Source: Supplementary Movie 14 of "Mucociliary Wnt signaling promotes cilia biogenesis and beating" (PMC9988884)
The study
The authors use the skin of Xenopus tropicalis (frog) embryos, which carries multiciliated cells with motile cilia, to ask whether Wnt signalling acts in motile cilia and whether it affects how they form and move.

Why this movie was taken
It is the control (label "Co") of a set of three high-speed films; the other two show embryos treated with the Wnt ligand WNT3A, or with WNT3A plus the Wnt antagonist DKK1. Here a live stage 28 embryo was kept in control buffer for 2 h, then placed between two coverslips to limit movement. Single panel, differential interference contrast, 20x water immersion objective; no fluorescent marker, grey levels only. Recorded at 993 frames per second; one second (993 frames) is shown, slowed to 60 frames per second. Only about half of the frames in the file are distinct. No clock or scale bar; the stated pixel size is 0.43 µm, so the field is about 150 by 43 µm if the file was not rescaled.

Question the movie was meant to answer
How do the cilia of multiciliated cells move, and at what frequency do they beat, in a buffer-treated embryo?

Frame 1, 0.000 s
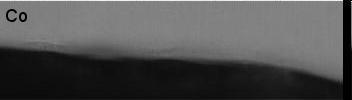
The skin of this tailbud embryo is a mucociliary epithelium, in which multiciliated cells sit scattered among mucus-secreting and ion-transporting cells. In Xenopus skin generally, each multiciliated cell carries roughly a hundred or more motile cilia. Dynein arms burn ATP to slide the axoneme's microtubule doublets, and the sliding is converted into bending: a fast, extended effective stroke, then a curled recovery stroke close to the surface. Because the basal bodies share a polarity, the cilia of a cell beat together and drive water from head to tail.

Here the embryo has had only buffer, so its beat is the baseline for asking whether Wnt ligand, perhaps acting within the cilium itself, alters motility within hours.

The epidermis is seen in profile, its yolky, pigmented tissue blocking the light. On one cell a tuft of cilia lies as a low, arched sheet with a refractile upper edge, only about 4 µm above the surface if the stated scale holds. That is less than the usual cilium length of over 10 µm, so the cilia are probably bent over. Fainter haze further along the flank probably marks one or two more tufts, less well focused. One frame cannot show whether the cilia are beating, or which stroke this is.

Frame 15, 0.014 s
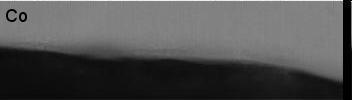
The cilia are beating: within 14 ms the tuft changes shape while the skin beneath it stays put, so axonemal bending rather than movement of the embryo explains the change. By 2 ms some cilia rise obliquely out of the low sheet as a slanted streak, reaching about 7 µm above the surface, nearly twice the sheet's height. The streak blurs over the next few milliseconds, and by 12 ms the tuft is low and flat again. A lift and fold-down this quick probably includes an effective stroke, when dyneins slide the doublets fastest, but the stroke's direction is not resolved.

Further along the flank, the fainter haze now proves to include a second active tuft: its slanted cilia, leaning away from the first tuft, show clearly from about 2 to 8 ms, then settle into a flatter layer by 12 ms. The tufts may therefore be at different phases. No full cycle can be identified yet, so the beat frequency remains open.

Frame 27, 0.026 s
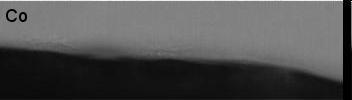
The cilia of the first tuft stay mostly bent low, but the stage of their stroke cannot be read here. From 14 to 22 ms they keep within about 4 to 5 µm of the skin, and the steep slant seen at 2 ms does not return. The sheet lies flat at 18 ms and shows a curved fold at one end by 20 to 22 ms. By 24 to 26 ms it is broadly arched, with faint wisps beginning to rise above it. No edge slides steadily in either direction, so the cilia could be landing from an effective stroke or starting to curl back. Bends travelling along the axonemes would give such rounded profiles, though single cilia cannot be followed.

The second tuft also stays low, changing from a flat layer to a rougher, slanted texture after about 22 ms.

The arch at 26 ms looks like the opening frame only in outline: the fine pattern of the tuft does not match, so no cycle has closed yet. One beat must therefore last longer than 26 ms, which puts the frequency below about 38 Hz; the next return of the same pattern is needed to measure it.

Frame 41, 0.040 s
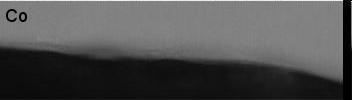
The second tuft passes through the extended part of its beat. Its cilia lie low at 28 ms, fan upward at 31 ms and stand steeply at 35 ms, reaching about 10 µm, not far short of the roughly 15 µm cilium length known for this species (PMC12019409). By 38 ms they have folded back to the surface. Straight axonemes sweeping down in about 3 ms would fit an effective stroke, but the direction is still not resolved.

The first tuft lifts too: between 28 and 32 ms faint wisps stand up to about 8 to 9 µm above its arched sheet, then the tuft is low and blurred. The wisps are spread along the tuft rather than forming one front, so its many cilia probably do not all lift at the same instant.

These lifts cannot be counted as one beat after the last. The first tuft's pattern at 28 ms does not match its lift at 2 ms, and the second tuft's upright fan at 35 ms does not match its slanted layer at 5 ms. Neither pattern has come back within 40 ms, so the beat is probably slower than about 25 Hz.

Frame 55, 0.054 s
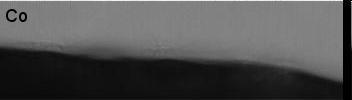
The first tuft's cilia show an ordered, low phase, probably the recovery stroke, with dyneins bending the axonemes close to the skin. From a faint, flattened sheet at 40 ms they form an arch with a refractile edge at 42 to 44 ms. This edge then extends away from the second tuft as a flat, sharp layer by 48 to 52 ms, and at 54 ms the sheet is broad and curves down at one end.

The pattern at 54 ms matches that of the opening frame but not that at 26 ms. This is the first return of the tuft to an earlier state, so one beat takes about 54 ms, or 18 to 19 Hz. A single interval is too little to settle it.

The cilia of the second tuft lie in a flat layer about 5 µm high at 45 ms, then lose that order. By 54 ms their texture is rough and reaches roughly 8 µm, probably because individual cilia are bending out of line with one another.

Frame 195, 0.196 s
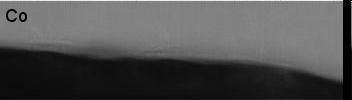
The cilia of both tufts are still beating over an unchanged skin outline, so basal motility continues in buffer. The first tuft's arch, with its edge over the middle of the tuft, recurs at about 97 and 153 ms after 44 ms. Two successive beats of 53 to 56 ms support the 18 to 19 Hz suggested by the first return.

Within the last beat, the cilia lie in a low layer from 148 to 168 ms that goes from an arch to a flatter, sharp-edged sheet reaching away from the second tuft, probably the recovery stroke. At 175 ms they break into faint oblique wisps, fade against the skin by 181 ms, then regain a weak refractile edge by 189 to 196 ms. The ordered low phase thus takes roughly half of the beat.

The second tuft is flat at 141 ms, rough at 155 to 161 ms, slanted and layered at 175 to 181 ms, then rough again by 189 ms. Its slanted layer also appears near 67 and 121 ms, so it repeats every 54 to 58 ms, close to the first tuft's rate but at a different phase. Nothing shows whether the two cells are coupled.

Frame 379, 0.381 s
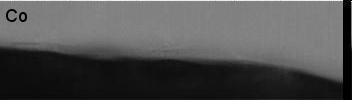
The motile cilia beat on with no visible change in tissue state, so buffer-treated cells sustain dynein-driven bending. The first tuft's mid-beat arch returns at about 206, 258, 308 and 359 ms, every 50 to 52 ms, or 19 to 20 Hz. Its flat layer, extended at the end away from the second tuft, appears at 327 ms and again at 381 ms but not midway, at 354 ms, as expected of one such layer per beat.

Between those points the cilia rise into wisps about 7 µm high at 334 ms and are low again by 347 ms. They arch with a refractile edge by 351 to 361 ms, and this edge then shifts away from the second tuft until 381 ms. A quick lift followed by a longer, low return fits effective and recovery strokes; if so, the effective stroke probably points toward the second tuft.

The second tuft alternates between rough and layered arrangements less clearly, but it too repeats, at about 55 to 58 ms for most of this interval. Being slightly slower, it falls behind the first tuft by roughly a quarter of a beat between about 150 and 350 ms. The two cells are therefore not locked to one phase here, although weak coupling is not excluded.

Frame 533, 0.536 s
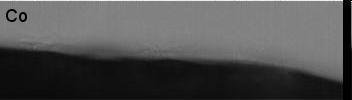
The motile cilia keep the same beat half a second into the recording: tuft height and skin outline are unchanged, so baseline motility in buffer neither fades nor speeds up visibly. The first tuft gives the clearest view yet of its slow phase. Its refractile edge slides steadily away from the second tuft from 516 to 536 ms, about 12 µm in 20 ms, while the cilia stay bent low, as expected of a recovery stroke. Earlier, the edge jumps toward the second tuft within about 7 ms (482 to 489 ms), then breaks into faint wisps at 496 ms. This fast-one-way, slow-back pattern strengthens the guess that the effective stroke points toward the second tuft, although a phase wave passing across the cell's cilia could also move the edge.

The edge lies at the far end at both 482 and 536 ms, but not at 509 ms, again giving a beat near 54 ms. The match is imperfect, as the later sheet is rougher.

The second tuft shows its own extended phase: from 490 to 502 ms a straight bundle leans away from the first tuft, its tips about 7 µm above the skin, then sinks into a low, disordered layer by about 506 to 510 ms. This probably is the end of an effective stroke, so both cells seem to push water the same way.

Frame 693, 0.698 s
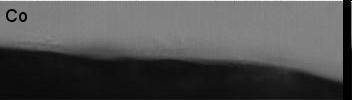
The first tuft now shows its two strokes at different heights. Near the skin the refractile edge lies at the end away from the second tuft at 650 ms; by 657 ms the cilia form a flat sheet within about 3 µm of the skin on the other side. They then rise into an arch with an upright wisp (670 ms), and from about 670 to 685 ms a raised front travels roughly 10 µm toward the second tuft, at about 0.7 mm/s. Below it, the low edge slides back about 7 µm the other way from 677 to 691 ms. High, fast movement toward the second tuft and low, slower movement back are what an effective stroke in that direction predicts, and a single phase wave would not easily give both.

By 698 ms a rough fold appears at the end nearest the second tuft while the low edge is still at the far end, so some cilia are probably already starting the next lift.

The mid-beat arch returns at about 573, 625 and 677 ms, every 52 ms, or about 19 Hz, with the same height over an unchanged skin outline: the beat holds steady in buffer. The second tuft repeats too, about every 50 to 58 ms, with a slanted layer leaning away from the first tuft at 650 to 661 ms. A shared rhythm would not by itself show coupling.

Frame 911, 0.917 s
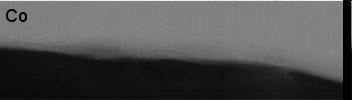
The multiciliated cells keep beating to nearly the end of the recording over an unchanged skin outline, so dynein-driven motility in buffer looks steady for about a second. The first tuft's mid-beat arch returns at about 732, 784, 841 and 893 ms, every 52 to 57 ms, without a missed beat even where its contrast is weak around 730 ms.

The first tuft repeats its asymmetric beat. Its cilia break into oblique wisps at 870 to 877 ms and fold into a low arch by 883 ms. The refractile edge then slides about 13 µm away from the second tuft until about 910 ms before fading, at roughly 0.5 mm/s, probably the recovery stroke. An effective stroke toward the second tuft still fits best.

The second tuft is now easier to read. Its cilia are layered at 863 ms, form a sharp edge about 5 µm high at 877 to 883 ms, slant upward at 890 ms, lose order, and are layered again at 917 ms. Its sharp layer returns at about 714, 768, 823 and 879 ms, every 54 to 56 ms, so both cells beat at 18 to 19 Hz. Their phase difference stays nearly constant here, which equal rates alone would explain; the control says nothing yet about coupling or about Wnt's effect.

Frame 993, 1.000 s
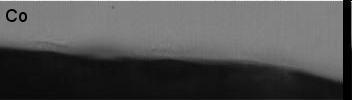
The first tuft is driving water toward the second: a small particle about 20 µm above the skin drifts that way, covering roughly 30 µm between 946 and 1000 ms, or about 0.55 mm/s. Because net flow follows the effective stroke, this is the strongest support yet for an effective stroke toward the second tuft. In Xenopus skin generally flow runs head to tail, so the tail probably lies that way too.

The particle moves in pulses: about 0.8 mm/s when it first appears at 938 to 946 ms, slowing to about 0.3 mm/s by 962 to 976 ms, then about 0.8 mm/s again at 978 to 992 ms. The slow spell falls while the first tuft's refractile edge, nearest the second tuft at 942 ms, slides about 15 µm back until 970 ms, as in a recovery stroke. The fast spell falls while the cilia break into wisps and blur. Flow even this far from the skin therefore seems to rise and fall with the beat, being driven mainly in the effective stroke, though this is a single particle over about one cycle.

The edge at 1000 ms is where it was at 946 ms, a 54 ms beat of 18 to 19 Hz. The second tuft also shows a slanted layer again at about 992 ms, at a different phase from the first. Coupling remains untested.

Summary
Multiciliated cells in the embryo's skin move water by bending many cilia together: dyneins slide the axonemal doublets, giving a fast extended stroke and a slow return near the surface. In buffer, two tufts beat throughout the second over an unmoving skin outline, and fainter movement at nearly the same rate suggests one or two more, out of focus. The first tuft's cilia alternate between a low, arched sheet (0, 54 ms) and wisps about 7 µm high (334 ms). Low down, within about 4 µm of the skin, their refractile edge slides away from the second tuft at about 0.5 mm/s (516 to 536, 885 to 910 ms), probably the recovery stroke. Above about 5 µm, features move the other way, at roughly 0.7 to 1.3 mm/s, as expected of the effective stroke. The second tuft shows the same split, so both cells push the same way. From 946 to 1000 ms a particle drifted in that direction at about 0.55 mm/s, so the cilia probably drive flow that way.

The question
The movie answers mostly. The first tuft's arch returns 17 times between 44 and 948 ms, every 53 ms, or 18.8 Hz; the second repeats every 54 ms, or about 18.5 Hz. A weaker component at 38 Hz is twice the beat, and patterns about 27 ms apart are opposite rather than alike. There is no trend in rate. These values rest on the file showing one second, since only half its frames are distinct. Movement is an asymmetric beat, best seen at 482 to 536 and 657 to 691 ms, but single cilia are not resolved. The paper's control-morpholino film gives a similar rate, 16 to 20 Hz. Its single WNT3A film gives about 18 Hz and the WNT3A plus DKK1 film mostly 13 to 15 Hz; one embryo each cannot show an effect of Wnt.

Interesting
The first tuft keeps time well: intervals run from 50 to 56 ms, varying by about 3%, although its contrast weakens around 700 to 770 ms. The second is looser, 46 to 60 ms. This suggests dyneins in many cilia are well paced within one cell, perhaps through the shared water. Confidence is moderate, as reading error is about 2 ms and some smoothing is involved. Longer recordings of single cilia in a tuft would test it.

The two tufts beat at nearly the same rate but not at a fixed phase: the second fell behind by about a quarter of a beat between 150 and 350 ms, then kept a roughly steady lag from about 550 ms. Neighbouring cells may beat independently or be weakly coupled through the water. The slip is fairly sure, its cause unknown. Tracking the phase difference over many cycles, then raising viscosity or stopping one cell's cilia, would separate these.

The particle moved fast, slow, then fast again (about 0.8, 0.3 and 0.8 mm/s), slow during the first tuft's recovery slide and fast as its cilia lifted. Flow 20 µm above the skin may pulse with each effective stroke. Confidence is low: there is one particle and about one cycle, and the coverslips may alter flow. Tracking seeded beads against beat phase at several heights would test it.

